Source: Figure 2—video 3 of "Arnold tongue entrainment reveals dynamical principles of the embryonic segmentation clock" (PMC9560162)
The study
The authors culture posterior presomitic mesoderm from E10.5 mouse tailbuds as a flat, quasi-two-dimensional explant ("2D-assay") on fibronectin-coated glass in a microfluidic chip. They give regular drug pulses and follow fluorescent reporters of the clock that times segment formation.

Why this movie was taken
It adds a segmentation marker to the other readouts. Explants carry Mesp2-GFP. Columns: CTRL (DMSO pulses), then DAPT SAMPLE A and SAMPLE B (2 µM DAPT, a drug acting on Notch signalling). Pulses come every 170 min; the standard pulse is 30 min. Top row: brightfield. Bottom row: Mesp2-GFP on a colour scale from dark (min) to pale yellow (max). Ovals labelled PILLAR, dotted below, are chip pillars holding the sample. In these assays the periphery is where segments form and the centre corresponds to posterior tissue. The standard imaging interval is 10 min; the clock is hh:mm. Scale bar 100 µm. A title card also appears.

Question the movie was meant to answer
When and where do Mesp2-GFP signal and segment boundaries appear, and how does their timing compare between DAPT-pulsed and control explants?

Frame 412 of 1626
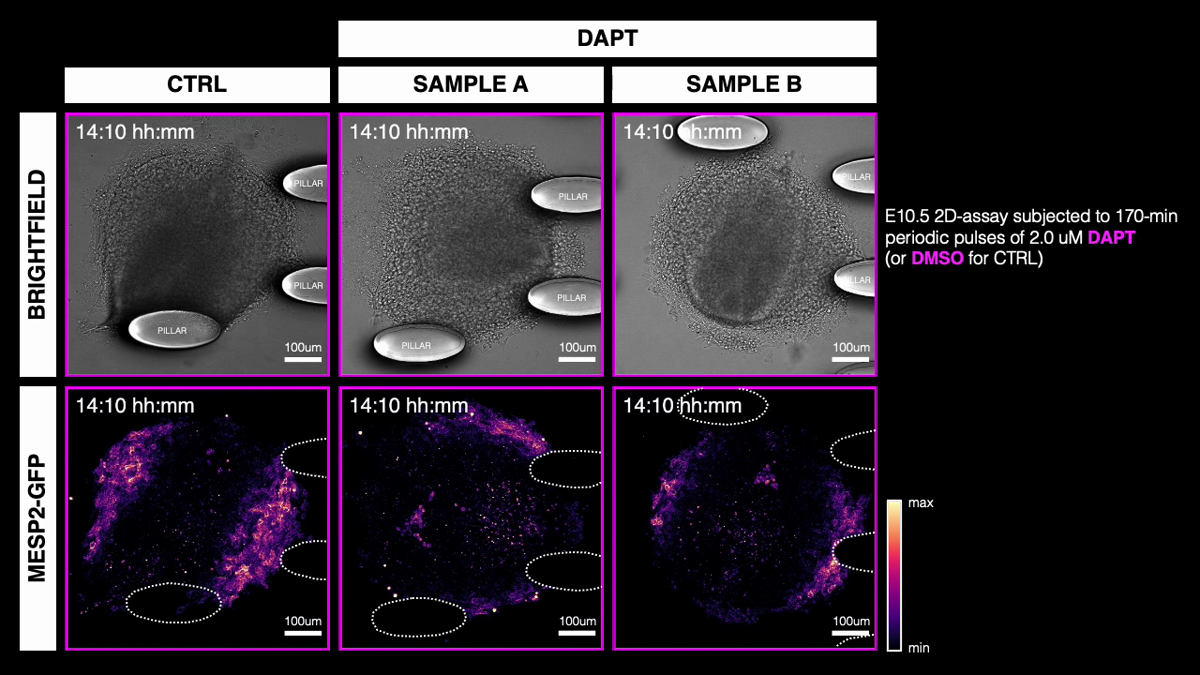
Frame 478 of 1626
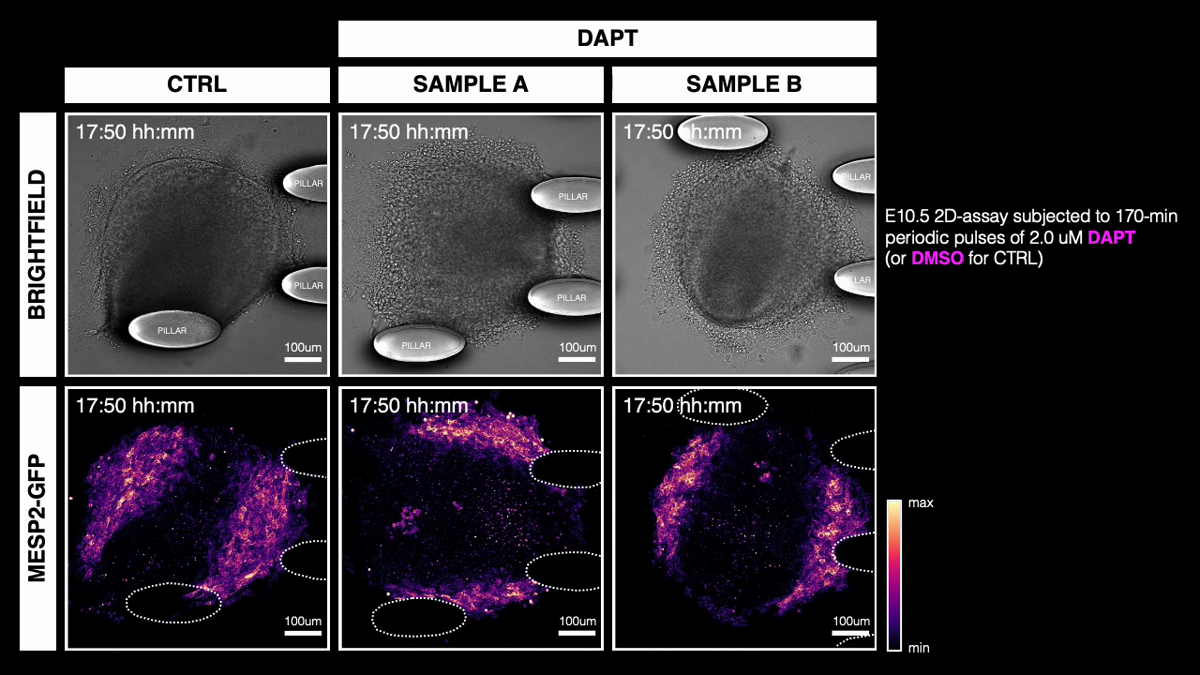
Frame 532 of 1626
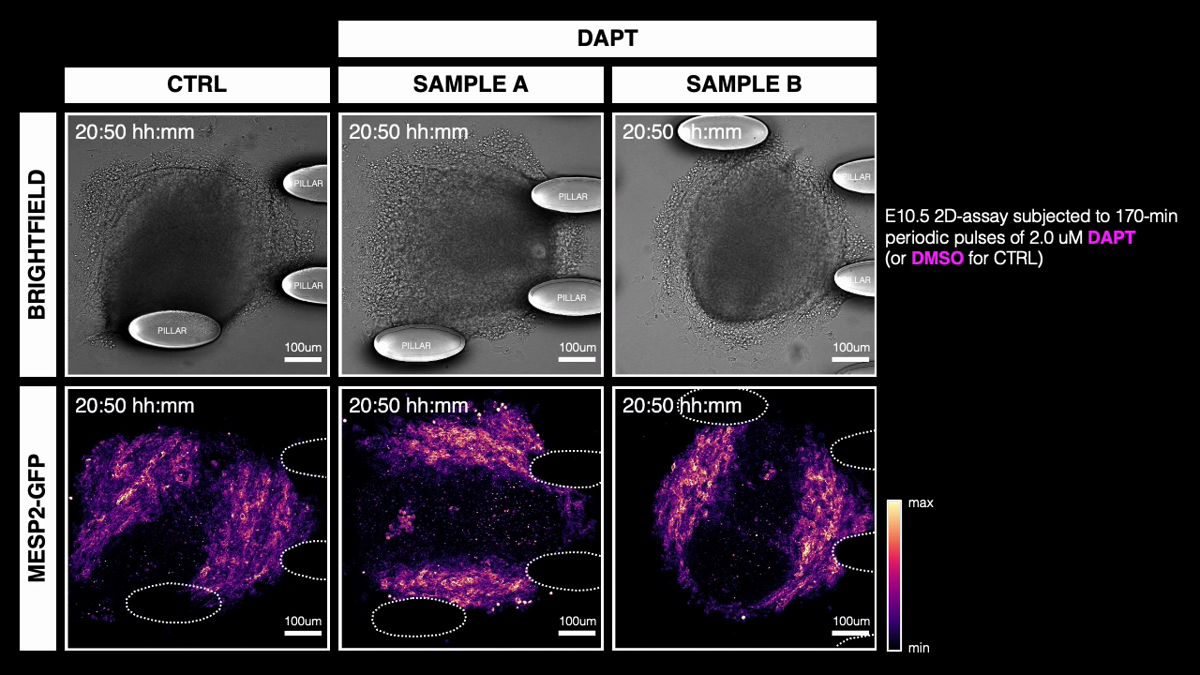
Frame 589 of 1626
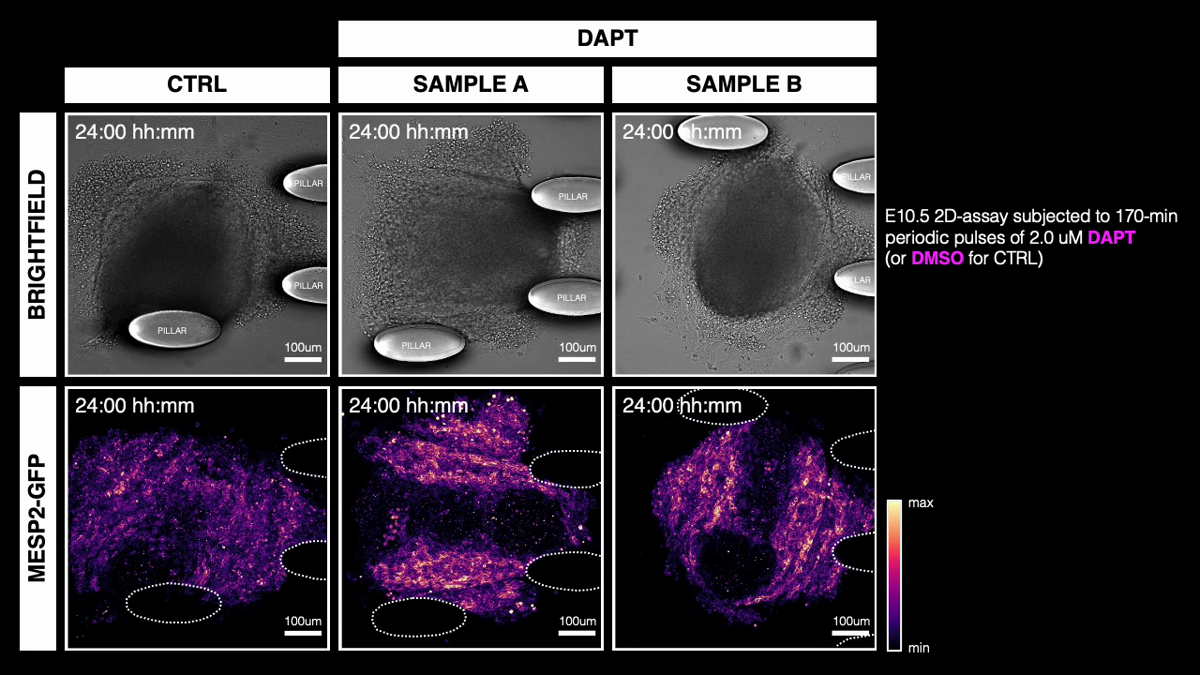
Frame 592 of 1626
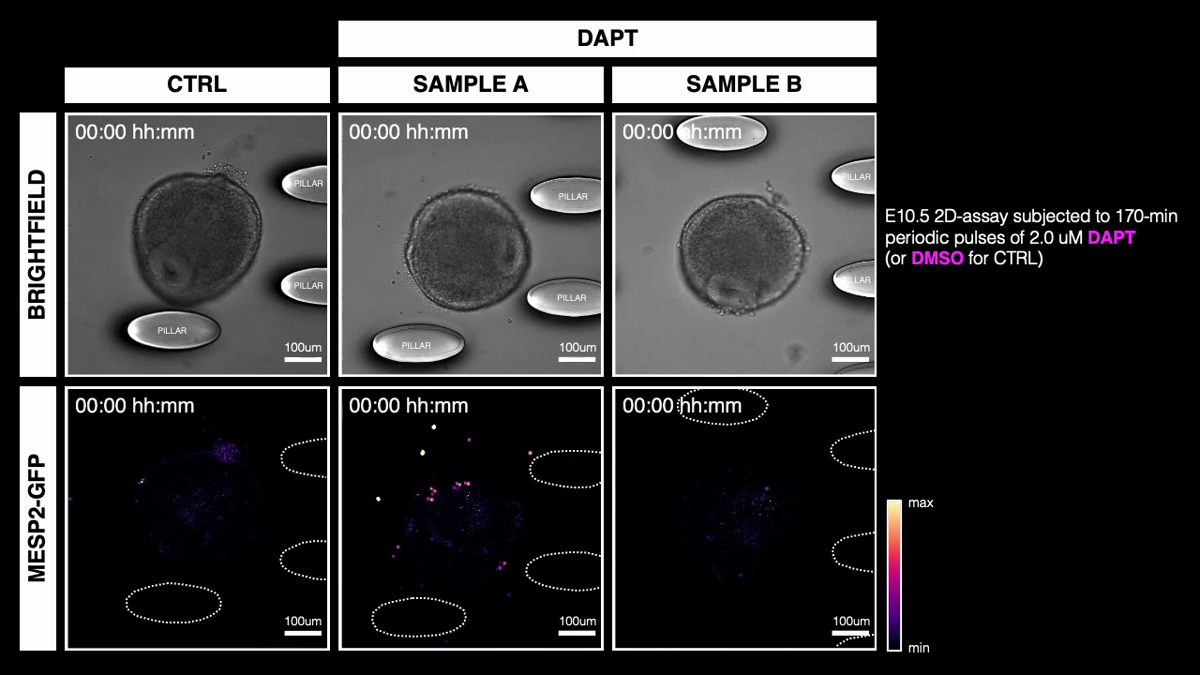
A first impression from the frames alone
Mesp2 steps recur at about the pulse interval under DAPT, while the control keeps a shorter rhythm and slips past the pulses. Seen: control reporter rises fastest near 10:30, 12:55, 15:15, 17:35 and weakly 20:00 (about 145 min apart). DAPT explants step near 13:20, 16:15, 19:15 and 22:35 (A) and 13:25, 16:00, 18:50 and 21:55 (B). DAPT steps stay within about 30 min of a pulse start, while the control moves 25-30 min earlier each cycle. Inference: brief periodic Notch inhibition paces the segmental output of the clock as well as any oscillation reporter. One control and four steps per DAPT explant cannot exclude simple slowing by DAPT.

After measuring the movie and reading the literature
Drug pulses set the segmentation marker's rhythm
In two mouse tail explants given a brief Notch-blocking drug pulse every 170 minutes, a segment marker brightened in steps close to the pulses, while the one untreated explant kept a faster rhythm of about 145 minutes, as the source paper already shows with more samples.

The test that would settle this for Mesp2, other pulse periods or continuous DAPT, cannot be run: I found Mesp2-GFP only at 170 min. With LuVeLu, the one 130-min movie pair I could measure came out against speeding up: control and DAPT both near 143 min, with DAPT peaks slipping from +20 to +80 min.

Mesp2 switches on in a new band of cells with each clock wave, and because its GFP accumulates, the total climbs in steps. The first reader claimed that these steps follow 170-min DAPT pulses but ignore DMSO pulses.

That is what the pixels show. After inverting the colour scale and dropping duplicated frames, the control rises fastest at 640, 780, 920 and 1060 min, DAPT A at 820, 990, 1170 and 1350, and DAPT B at 820, 970, 1130 and 1320. Eight of eight DAPT steps, in 2 of 2 explants, fall within 30 min of a pulse start; the single control slips about 30 min per cycle. In a common window the periods are 144, 180 and 174 min. Flanks mostly agree and no optical jump occurs at pulses.

The movie alone does not prove locking. B's intervals range from 150 to 190 min, A stays above 170, and a clock merely slowed to 160-180 min would align this well in both explants 2-5% of the time. Other reporters help: in 3 of 3 170-min DAPT movies, five explants align with pulses, and three Axin2 explants that start near 120 min do so from about 820 min. Their fitted periods, 182-204 min, again exceed 170.

The paper's larger LuVeLu dataset carries the causal argument. Period tracks pulses from 120 to 180 min and is shorter than control at 130 min (n=39 against 30, p=0.003), though 120 and 140 min do not differ significantly from control. Phases converge, and the period recovers after release. I accept entrainment at 170 min, at 0.93. That Mesp2 would follow other pulse periods is inference.

The result is already in print. Fig 2D plots Mesp2-GFP period in 8 control and 9 DAPT explants (p=0.01), with some overlap. Fig 2-S1 draws the DAPT traces against the pulses, and the text states that Mesp2 matches LuVeLu. The slip of controls past pulses is plotted for LuVeLu. The finding correctly recovers the movie's intended message, and nothing of substance is left as new.

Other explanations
Simple slowing by DAPT, unrelated to pulse timing. FOR: 2-5% chance of the observed alignment in both explants if slowed to 160-180 min; fitted periods often above 170; the 130-min movie pair does not speed up. AGAINST: LuVeLu follows pulse periods, shorter than control at 130 min (Fig 3-S1) and with median period falling over time at 120 and 130 min; phases converge; Axin2 explants in 3 of 3 cases align by 820 min. About 0.05.
Optical or flow artefact at pulses. FOR: sharp dips during pulses in some of the paper's Mesp2 traces, unexplained. AGAINST: DMSO pulses do not time the control steps; no jump in brightfield or central GFP. About 0.01.
Display scaling, repeated frames, saturation. AGAINST: checks. Under 0.01.

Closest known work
Nearest, opened: PMC9560162 (the source). Same experiment, reporter and movie, with 17 Mesp2 explants. What is left as new: nothing beyond a per-cycle reading of one control and two DAPT explants.
PMC11165719 (opened, passages only): a clock model; cites Sonnen 2018 entrainment; no Mesp2 entrainment in those passages.
PMC4912627 (abstract opening only): more Delta copies give faster zebrafish segmentation; chronic, not pulsed.
Sonnen 2018 and Soza-Ried 2014: not opened, known here only through the source's description: the earlier microfluidic entrainment, and periodic Delta in zebrafish read by somite size and morphology.

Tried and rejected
Smoothing widths: DAPT steps move by at most 20 min; weak control steps depend on the width. Unequal fit windows replaced by equal ones; conclusion unchanged. The 130-min pair as a period test failed to show speeding up. Pulse-triggered optical jump not found. First Axin2 border detection failed and was redone successfully. Random-phase simulation: alignment at an unaltered 140-146 min period has at most 0.01% chance in both explants, at 160-180 min 2-5%.

